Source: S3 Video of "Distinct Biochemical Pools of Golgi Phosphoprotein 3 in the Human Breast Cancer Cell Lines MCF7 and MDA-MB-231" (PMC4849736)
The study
The authors compare the biochemical and cellular properties of GOLPH3, a peripheral membrane protein found mostly at the Golgi apparatus and also in the cytosol, in two human breast cancer lines (MCF7 and MDA-MB-231) and a non-tumorigenic breast line (MCF 10A).

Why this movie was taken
It is the MCF7 part of a live-imaging comparison of the three lines. The cells transiently express GOLPH3 tagged with GFP (shown in grey; brighter means more GFP-GOLPH3) and are otherwise untreated. They were imaged at 37°C by fluorescence microscopy with a 63x oil objective, 14-18 h after transfection. The large right panel shows a cell; the two narrow left panels appear to be enlarged regions of it, but the paper does not explain the layout. The printed clock (min:s) runs from 00:00 to 02:15, about 0.6 s per frame if evenly spaced. The 10 µm scale bar lies under the right panel and probably applies only to it.

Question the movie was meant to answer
Where is GFP-GOLPH3 in a living MCF7 cell, and how does its distribution behave over time?

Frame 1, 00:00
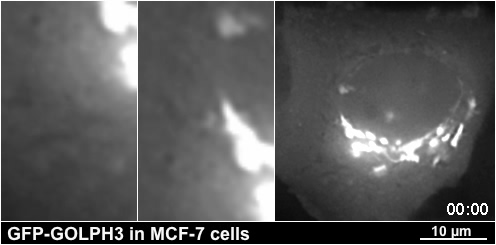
GOLPH3 is a peripheral protein with no membrane-spanning segment. From other work, it docks on trans-Golgi membranes by binding the lipid PI4P, and it exchanges with a cytosolic pool. There it helps retain glycosylation enzymes in the Golgi through COPI and, by binding the motor MYO18A, is proposed to link the membrane to actin, pulling it into tubules and vesicles that carry cargo outward. The movie asks how this MCF7 cell divides GFP-GOLPH3 between membrane and cytosol, and whether carriers bearing it leave the Golgi.

At the start, most of the concentrated GFP-GOLPH3 sits on a Golgi that cups one side of the nucleus as a chain of closely packed, partly joined elements, consistent with a largely intact juxtanuclear ribbon. A dimmer haze fills the cytoplasm out to the cell edge, showing the soluble pool, though overexpression probably enlarges it. The nucleus stands out as a smooth, slightly darker oval with a faint, broken rim, which could be thin Golgi elements or other membrane along the envelope.

A weaker patch lies apart from the ribbon at the nuclear edge, and one end of the ribbon tapers to a point beside a faint spot. These could be a tubule and a carrier, but a single frame cannot show budding.

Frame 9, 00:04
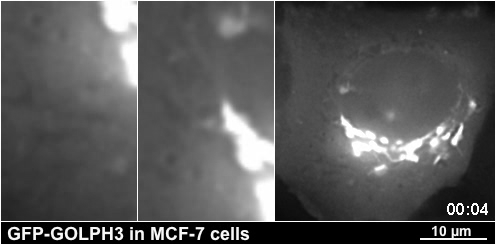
Over these four seconds the Golgi body holds still while thin membrane extending from it keeps changing shape. The ribbon's bright elements keep their places, so GFP-GOLPH3 remains concentrated on a stable compartment.

The separate patch at the nuclear edge now looks like a Golgi element bearing a tubule: its blurred tail sharpens into a wavy thread by about 1–2 s, then appears bent into a hook by 3–4 s, while the patch stays put. Such bending within seconds probably reflects motors or cytoskeletal movement acting on flexible membrane, though this marker shows neither. At the ribbon's opposite end, an element sends a straight thread nearly 2 µm toward the cell margin between 3 and 4 s, probably a rapidly extending tubule.

Beside the ribbon's pointed end, the faint spot stretches into a wisp reaching outward, then shortens again, still next to the ribbon. That fits a tubule extending and retracting, or a carrier shifting through focus, rather than a clear departure. About 6 µm out in the cytoplasm, a faint, bending rod about 1–1.5 µm long moves roughly 2 µm, mostly sideways to the Golgi, before fading near 4 s. It behaves like a tubular carrier, but its origin is unseen, so no budding event is established yet.

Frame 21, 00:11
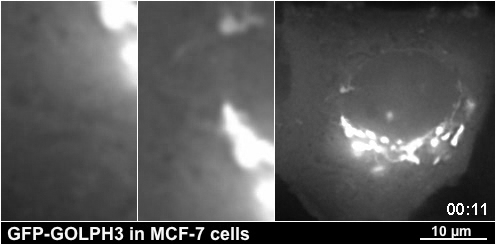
The Golgi keeps its GFP-GOLPH3 on a fixed set of elements, and no carrier can be followed leaving it. The straight thread at the ribbon's opposite end shortens and is gone by about 8 s without leaving a visible fragment, so it probably retracted into its element. The spot beside the ribbon's pointed end stays within about the same short distance of it through 10 s, at times with a faint bridge between them. That favours a tethered tubule or a docked element over a carrier in transit, and its fading at 11 s does not establish departure.

At 11 s the plane of focus evidently shifts: the Golgi element on the cytoplasmic side of the ribbon blurs, while a spot overlying the nucleus and the thread on the separate patch sharpen together. The spot is therefore probably membrane above or below the nucleus. The earlier "bending" of that thread may likewise have been partly focus. The faint curved streak reappears near its earlier place, suggesting a lasting thin tubule.

Around 6–10 s, dark strands cross the cytosolic haze near the Golgi, probably organelles such as mitochondria that exclude soluble GFP-GOLPH3.

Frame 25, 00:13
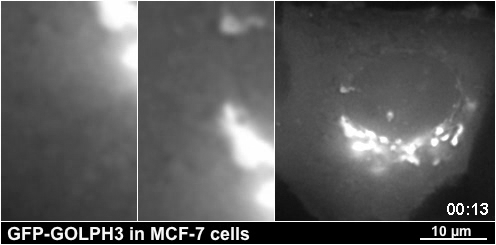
The separate Golgi element at the nuclear edge now appears to carry a second, very thin tubule. The curved streak, whose origin could not be traced earlier, lines up with this element's base by about 12 s, reaching roughly 3 µm into the cytoplasm. It then shortens to a faint outer remnant and is gone by 13 s. Retraction or detachment would fit, but no fragment is seen travelling away. The nuclear rim dims while the spot over the nucleus sharpens and shows a short tail, so continuing focus drift may explain the loss.

The ribbon's pointed end resolves from a solid wedge into a narrow finger with a fainter arm beside it and a dark gap between them. The gap grows clearer from frame to frame, suggesting a small loop or fenestrated edge of Golgi membrane, either remodelling or coming into focus. GFP-GOLPH3 otherwise stays on the same ribbon elements, with no clear loss to the cytosol.

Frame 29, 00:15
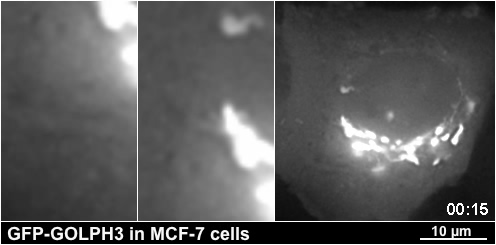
The Golgi now shows fine membrane linking and extending from its bright elements, while the elements themselves stay in place. A thin strand comes into view between neighbouring elements on the cytoplasmic side of the ribbon. At the end opposite the pointed tip, beaded threads run up along the nuclear edge, so at least part of the broken nuclear rim is probably thin Golgi tubules carrying GFP-GOLPH3. They need not be newly formed: ribbon elements and the dark, organelle-like strands in the cytosol sharpen together while the spot over the nucleus blurs, indicating another focus shift.

The dark gap beside the pointed end fills within about a second, leaving the arm as a faint shoulder. This weakens my loop or fenestration reading, since focus could have both revealed and hidden the gap. From about 14 s, faint wisps reach outward from this tip's flank, possibly short tubules, but they stay beside the ribbon and no carrier is seen leaving.

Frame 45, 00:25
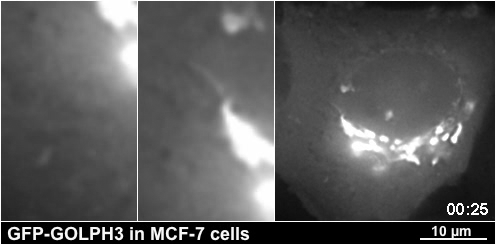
The Golgi now extends a clear tubule carrying GFP-GOLPH3 from its pointed end. It begins as a stub about 1 µm long at 17 s, lengthens slowly to about 2 µm by 23 s, then roughly twice as fast to nearly 3 µm by 25 s, curving into the cytoplasm away from the nucleus. Progressive lengthening while the ribbon keeps its place argues against focus alone. A pull on the tip by a motor or a growing microtubule could produce this, with GOLPH3-MYO18A possibly helping deform membrane at its base, but none of these is labelled. The ribbon's tip narrows into a slight hook where the tubule joins it, perhaps because membrane is being drawn out. The tubule still appears attached, so no carrier has been released.

Farther out, about 7 µm from the ribbon, a GFP-GOLPH3-bearing carrier comes into view at 20 s as a rod over 1 µm long, rounds up and stays nearly still until about 23 s. It then sets off toward the Golgi and is nearly 2 µm closer by 25 s. It dims briefly as it starts but remains visible in every frame, so this is one object moving inward. Its origin is unseen; from other work, GOLPH3 also occurs on endosomes and the cell surface (PMC7425898), so an endosomal source is possible.

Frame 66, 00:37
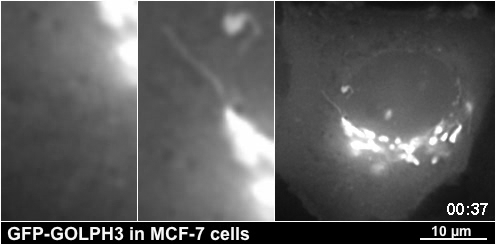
A carrier now reaches the Golgi. The inbound object covers a further 3 µm between 25 and about 27.5 s, averaging roughly 1.3 µm/s, and stretches into a rod nearly 2 µm long aimed at the ribbon. It then rests as a short rod against the ribbon's margin for about two seconds and is gone by 30 s, without a focus shift at that moment. Its speed and direction suit dynein on a microtubule, probably ending in docking and fusion, although the ribbon's glare hides the merger and no motor is labelled.

The tubule from the Golgi's pointed end grows in a burst: its tip gains only about half a micrometre to a micrometre between 25 and 33 s, then reaches about 5 µm from the ribbon at 37 s. The peak, near 0.5 µm/s, suits a plus-end motor such as a kinesin; in reconstituted membranes, kinesin extends tubes much faster than microtubule-tip attachment alone (PMC7090928). The tubule carries far less GFP-GOLPH3 than the ribbon, as expected of so thin a membrane. Its neck looks faint at times, yet its far end does not move off, so fission is not established.

At the ribbon's opposite end, the outlying bright element sends out a straight thread along the cell margin, about 3 µm long by 37 s.

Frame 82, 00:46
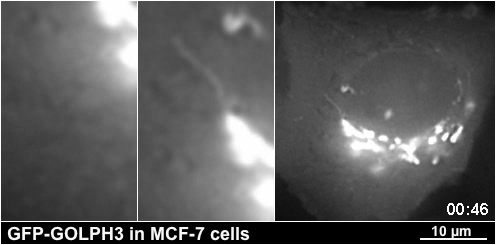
The Golgi's tubule stays attached but loses ground, then slowly regrows. Its tip falls back from about 5 to a little under 4 µm from the ribbon within roughly two seconds after 37 s, then creeps out to just over 4 µm by 46 s. So abrupt a recoil is what a stretched membrane tube does when its pulling motor lets go and tension draws it back. It stops partway, perhaps because other motors or contacts still hold the shaft, and renewed pulling could explain the regrowth. Loss of an outer piece by fission is possible, but none is seen travelling away. At nearly the same time, the thread from the outlying element at the ribbon's opposite end shortens step by step and is gone by 40 s, with no fragment seen moving off, so it probably retracted too.

The thread on the separate nuclear-edge element also loses its long, returning limb early on, leaving a shorter, wavy tail. Near the ribbon's opposite end, a faint strand shows along the nuclear side around 43–44 s, perhaps another tubule. A short streak farther out in the cytoplasm at 46 s could be a carrier, but its origin is untraced.

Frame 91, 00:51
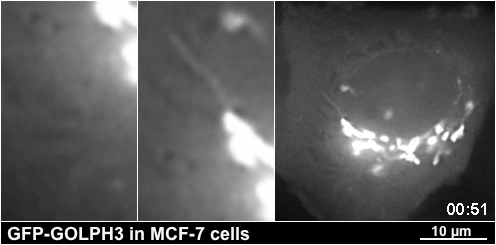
The Golgi tubule persists in a near-stall, still joined to the ribbon more than half a minute after it first appeared. Its tip gains at most a few tenths of a micrometre, staying a little over 4 µm out, so pulling and membrane tension are probably close to balanced, or contacts along the shaft are anchoring it. The tubule's bend near its base looks straighter by 51 s, which could mean renewed tension, but focus shifts in that last step.

That shift sharpens the ribbon while blurring the spot over the nucleus and the thread on the separate element. At the ribbon's opposite end, it reveals a strand joining the outlying spot to the ribbon, so that spot is probably connected Golgi membrane rather than a free carrier. Small round dark spots in the nearby cytosol are probably organelles that exclude soluble GFP-GOLPH3.

The cytoplasmic streak I suggested might be a carrier at 46 s stays put, so nothing shows it in transit.

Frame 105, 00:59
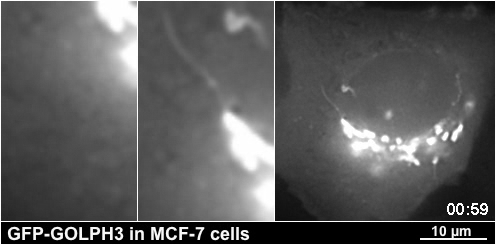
The Golgi tubule breaks its near-stall and lengthens again, from a little over 4 µm to roughly 5.5 µm, reaching most of that length by 56 s. Its near shaft holds its line while the outer part swings: the tip bends away from the nucleus at 54 s, turns by 56 s, looks shorter and fainter at 58 s, then is long and smoothly curved at 59 s. A free end steered by motors engaging a microtubule, or carried by a moving one, could do this, although the brief shortening may be focus.

A slightly brighter point stays about 1.5–2 µm from the ribbon from 55 s. It could be a swelling or a contact anchoring the shaft. The neck below it is faint, but no piece separates.

An element on the ribbon's cytoplasmic side also pushes out a second tubule toward the cell margin. A short, thick stub protrudes at 53–55 s and draws back by 57 s; then a thin thread is about 1.3 µm long at 57.5 s and just over 2 µm within the next second. This stepwise lengthening from a fixed element is real growth, fast enough for a motor, even though focus changes slightly and the separate element's thread and the spot over the nucleus sharpen.

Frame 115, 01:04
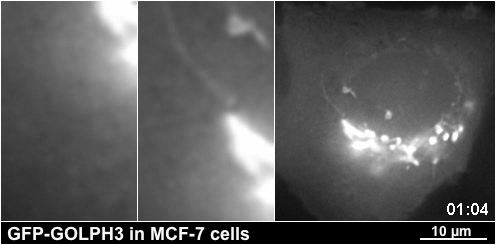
The Golgi tubule lengthens again, from roughly 5.5 µm to about 7 µm from the ribbon, with much of the visible gain by 63 s. Its outer part now curves roughly parallel to the nuclear edge, and a sharper bend partway along the shaft at 60–63 s has smoothed by 64 s. A motor drawing the tip along a curved microtubule while the shaft straightens under tension would fit, though the track is unlabelled.

The shaft looks fainter as it extends, perhaps because the tube is narrowing or GFP-GOLPH3 is being spread over more membrane; focus drift contributes, since by 64 s the spot over the nucleus sharpens while the nuclear rim dims. A faint stub becomes clearer beside the tubule's base, so the base may fork or overlap another short tubule. The join is indistinct, but no outer piece moves off, so fission remains unproven.

The thread on the ribbon's cytoplasmic side persists, supporting a second, stable tubule.

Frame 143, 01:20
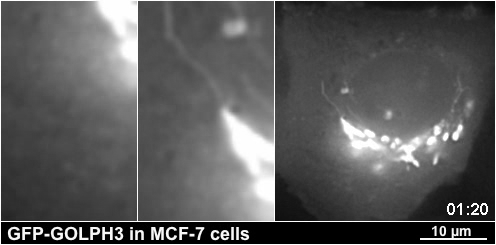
The Golgi's long tubule first extends further, to about 8 µm by 69 s, then loses ground sharply but stays attached. Its tip falls back to just over 5 µm by about 74 s, with some 2 µm lost within three seconds, then regains nearly a micrometre to about 6 µm by 80 s. Such a recoil again fits a motor letting go; in reconstituted membranes, kinesin-pulled tubes following growing microtubule ends also retract and extend again (PMC7090928). The smooth curve meanwhile becomes two straighter segments meeting at a bend. Straight runs on either side of a fixed point suggest that a contact or microtubule crossing holds the shaft there while tension pulls along it, though no track is labelled. The shaft's join to the narrowed ribbon tip is now clearer, weakening the earlier hints of fission at its neck.

A fine strand emerges beside this tip, along the nuclear edge toward the separate element, so that element may not be truly isolated from the ribbon. At the opposite end, thin membrane at the nuclear edge shows a fork by 80 s, one limb arching toward the outlying element. The separate element's thread fades as the ribbon sharpens, so focus may have revealed these strands. GFP-GOLPH3 therefore marks a more extensive tubular network than first appeared, and no carrier is seen leaving.

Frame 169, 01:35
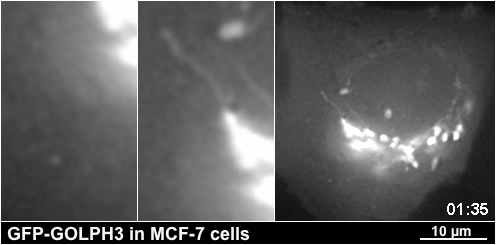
The Golgi's long tubule makes another extension and then collapses. Its tip eases back to about 5.7 µm by 86–88 s, pushes out in a slightly new direction to about 7.5 µm by 92 s, near 0.5 µm/s, then loses roughly 2.5 µm within two seconds and ends close to its bend, leaving about 5 µm. The shortening passes through intermediate lengths and no fragment is seen, which favours recoil after a motor let go, though loss of an outer piece is not excluded. Stopping at the bend supports an anchoring contact there, and the remaining outer shaft looks thicker and brighter, as if released membrane had bunched up.

An element at the ribbon's cytoplasmic side bulges from about 90 s, shows a thin streak about 2 µm long at 93 s and is only a blurred stub by 95 s. This could be a short-lived tubule, but focus shifts here too.

About 5 µm from the ribbon, two faint spots lie roughly 2.5 µm apart and are visible together from about 84 to 92 s. Each only jiggles or drifts slowly before one fades, so they are separate, perhaps tethered or pausing carriers rather than one in transit. Their origins are unseen, so Golgi export is still unproven.

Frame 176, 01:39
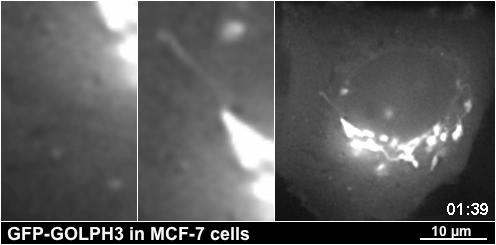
The Golgi's long tubule keeps its length, with its tip still about 5 µm from the ribbon, so the recoil has stopped. Its end bends into a small hook around 98 s and its wavy shaft is straighter by 99 s. The membrane therefore stays flexible but held, probably by the contact I inferred at the former bend.

The rest of the change is mostly focus, since the ribbon sharpens while the spot over the nucleus blurs. It reveals a wavy strand linking two ribbon elements on the cytoplasmic side, a separate element just beyond them, and, at the opposite end, a thin loop arching from the nuclear-edge thread to the bright outlying element. GFP-GOLPH3 thus marks connections as well as dense Golgi elements. The fine strand along the nuclear edge fades.

The outlying cytoplasmic spot only jiggles by a few tenths of a micrometre, as if its motor were idle or it were tethered. The second spot, about 3 µm from it, is back by 99 s at the place it occupied before fading, so refocusing is the likelier explanation than a new carrier from the Golgi.

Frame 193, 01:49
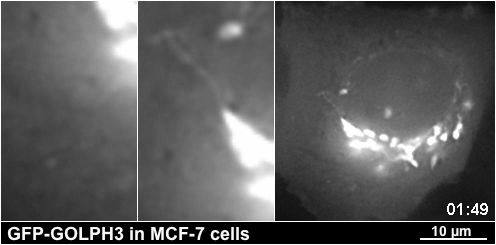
The Golgi's long tubule survives an apparent break and stays joined to the ribbon. Its near shaft fades from 101 to 104 s while the outer stretch holds its place, then the whole shaft is visible again from 106 s. Fission followed by refusion at the same spot is unlikely; the near shaft probably left focus, so a faint neck in this cell is poor evidence for scission.

The main bend stays about 5 µm from the ribbon, but the end beyond it is mobile. It curves away from the nucleus by 106 s, looks straight with a bulb-like tip at 107 s, then shows a side limb about 1 µm long at 109 s. A free end swinging around a held point would fit, perhaps with a motor engaging a crossing microtubule, though a small fork is possible.

The wavy link between ribbon elements disappears at 109 s as the spot over the nucleus sharpens, so that is focus rather than disconnection. The outlying spots only jiggle and fade, leaving export from the Golgi unproven.

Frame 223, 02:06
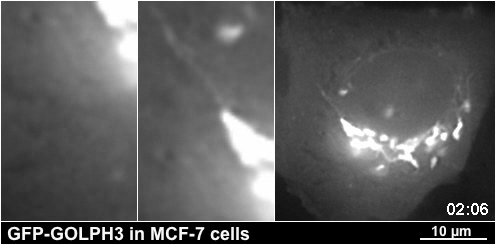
The Golgi's long tubule first draws back to its bend and then extends again in a new direction. The side limb is gone by about 111 s, leaving a shaft about 4.5 µm long, but returns briefly near 116 s and again at 118–120 s, so the tip keeps probing sideways or moves through focus. By 120 s its outer part looks thicker, as if slack membrane had gathered there. From 123 s a thin end pushes past that point, reaching roughly 6 µm by 126 s, nearly in line with the shaft. A motor re-engaging could explain this, and repeated extension beyond the same place supports an anchoring contact.

Focus shifts near 115–117 s, then looks fairly steady. At the opposite end, the loop that joined the nuclear-edge thread to the outlying element opens at its crest around 122 s. The limb on the outlying element straightens and lengthens to about 4 µm by 126 s, a second extending tubule; its contact with the thread broke, or was only an overlap.

In the cytoplasm, an outlying spot idle for many seconds dashes nearly 2 µm in about a second at 115–116 s, closer to the Golgi, pauses, then creeps inward by 121 s. A fainter spot next moves outward by nearly 3 µm, perhaps the same carrier reversing. Its start outside the ribbon means it does not show export.

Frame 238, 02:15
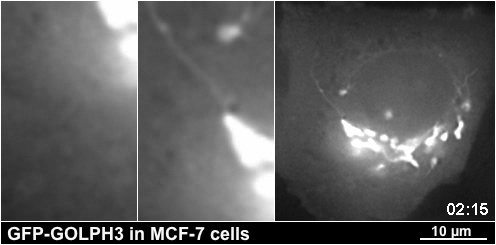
The Golgi sends its long tubule out again, from about 6 µm to about 7.5 µm by 129–131 s and roughly 8.5 µm by 134–135 s. The near shaft fades at 130–131 s while the outer part stays in place, so focus rather than shortening explains that dimming. In the last frame the end curves from its outward course to run more nearly parallel to the nuclear edge, and a faint strand reaches a bright point that had appeared beyond the tip a moment earlier. If that strand is the same tubule, it is now about 10 µm along its curve, its longest, as expected if a motor follows a curved microtubule; the point could instead be a separate carrier meeting it. A brighter point and bend lie about 5 µm out, again supporting a holding contact there. The faint neck, beside a dark spot that is probably an organelle, does not establish scission.

At the ribbon's opposite end, the outward strand swings toward the cell margin and appears forked by 135 s, having met the nuclear-edge thread again, so both ends of the Golgi support mobile tubules.

Overall, this cell keeps GFP-GOLPH3 on a stable ribbon, its flexible tubules and in a steady cytosolic pool; one carrier was followed into the ribbon's margin, while release of one is never shown.

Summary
From other work, GOLPH3 binds PI4P on trans-Golgi membranes and exchanges with a cytosolic pool. In this MCF7 cell, GFP-GOLPH3 stays concentrated on a juxtanuclear ribbon whose elements largely keep their places for 135 s, above a dim cytosolic haze. Thin membrane at the ribbon's edges is far more active. From about 17 s the ribbon's pointed end extends a tubule, which reaches roughly 5 µm by 37 s, recoils to just under 4 µm, nearly stalls around 46–51 s, and reaches about 8 µm at 69 s. It recoils to just over 5 µm by 75 s, extends to about 7.5 µm at 92 s, collapses to 5 µm within two seconds, and reaches at least 8.5 µm by 135 s, perhaps 10 µm in the last frame. Motor pulling opposed by membrane tension probably drives these bursts and recoils, though no motor or track is labelled. Other elements send out short-lived tubules of about 2–3 µm, and at the opposite end a membrane loop opens at 122 s and one limb extends outward. Focus shifts repeatedly hide and reveal fine membrane. One cytoplasmic carrier travels inward to the ribbon at 23–28 s; another dashes inward at 115 s. None is traced leaving the Golgi.

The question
The movie answers this partly. Location is clear for this cell: GFP-GOLPH3 is mostly on the Golgi ribbon, with less on thin tubules and a diffuse cytosolic pool, as 00:00 and 02:15 show. Behaviour is clear in outline: the ribbon persists while a tubule absent at 00:00 is present at 00:51, 01:35 and 02:15, with changing length and shape. Traffic toward the Golgi is shown once: a carrier visible without a gap from 20 s crosses about 4.5 µm at 1 µm/s or more and rests at the ribbon's margin before vanishing at 30 s, although its fusion is hidden by glare. Vesicle release is not shown. The brightest ribbon elements are at the display limit, so their steady look cannot reveal exchange between the two pools. One overexpressing cell cannot represent MCF7, and comparison with the other lines needs their movies measured in the same way.

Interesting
First, the long tubule repeatedly bends, stops or extends again about 5 µm from the ribbon; the recoils at 75 and 94 s both end near there. A contact or microtubule crossing may hold it there. I am fairly confident of the repeated position, less of the cause. Imaging labelled microtubules and ER alongside, then adding nocodazole, would test this.

Second, the tubule stays attached for nearly two minutes without proven scission. From other work, GOLPH3 promotes PI4P-dependent Golgi curvature and tubulation for outbound carriers (PMC7425898), so excess GOLPH3 could favour tubulation over fission, or long-lived tubules may be normal here. Attachment is fairly sure, despite a neck that fades with focus; the cause is a guess. Compare endogenously tagged GOLPH3, MYO18A depletion and a GOLPH3 mutant unable to bind PI4P, using fast volumetric imaging.

Third, the best-traced carrier moves toward the Golgi, not away. I am confident of its path, less of its fusion and not of its source. It could be endosome-derived membrane, or an earlier Golgi carrier returning. Co-imaging endosomal and Golgi-enzyme markers, with dynein inhibition, would separate these.

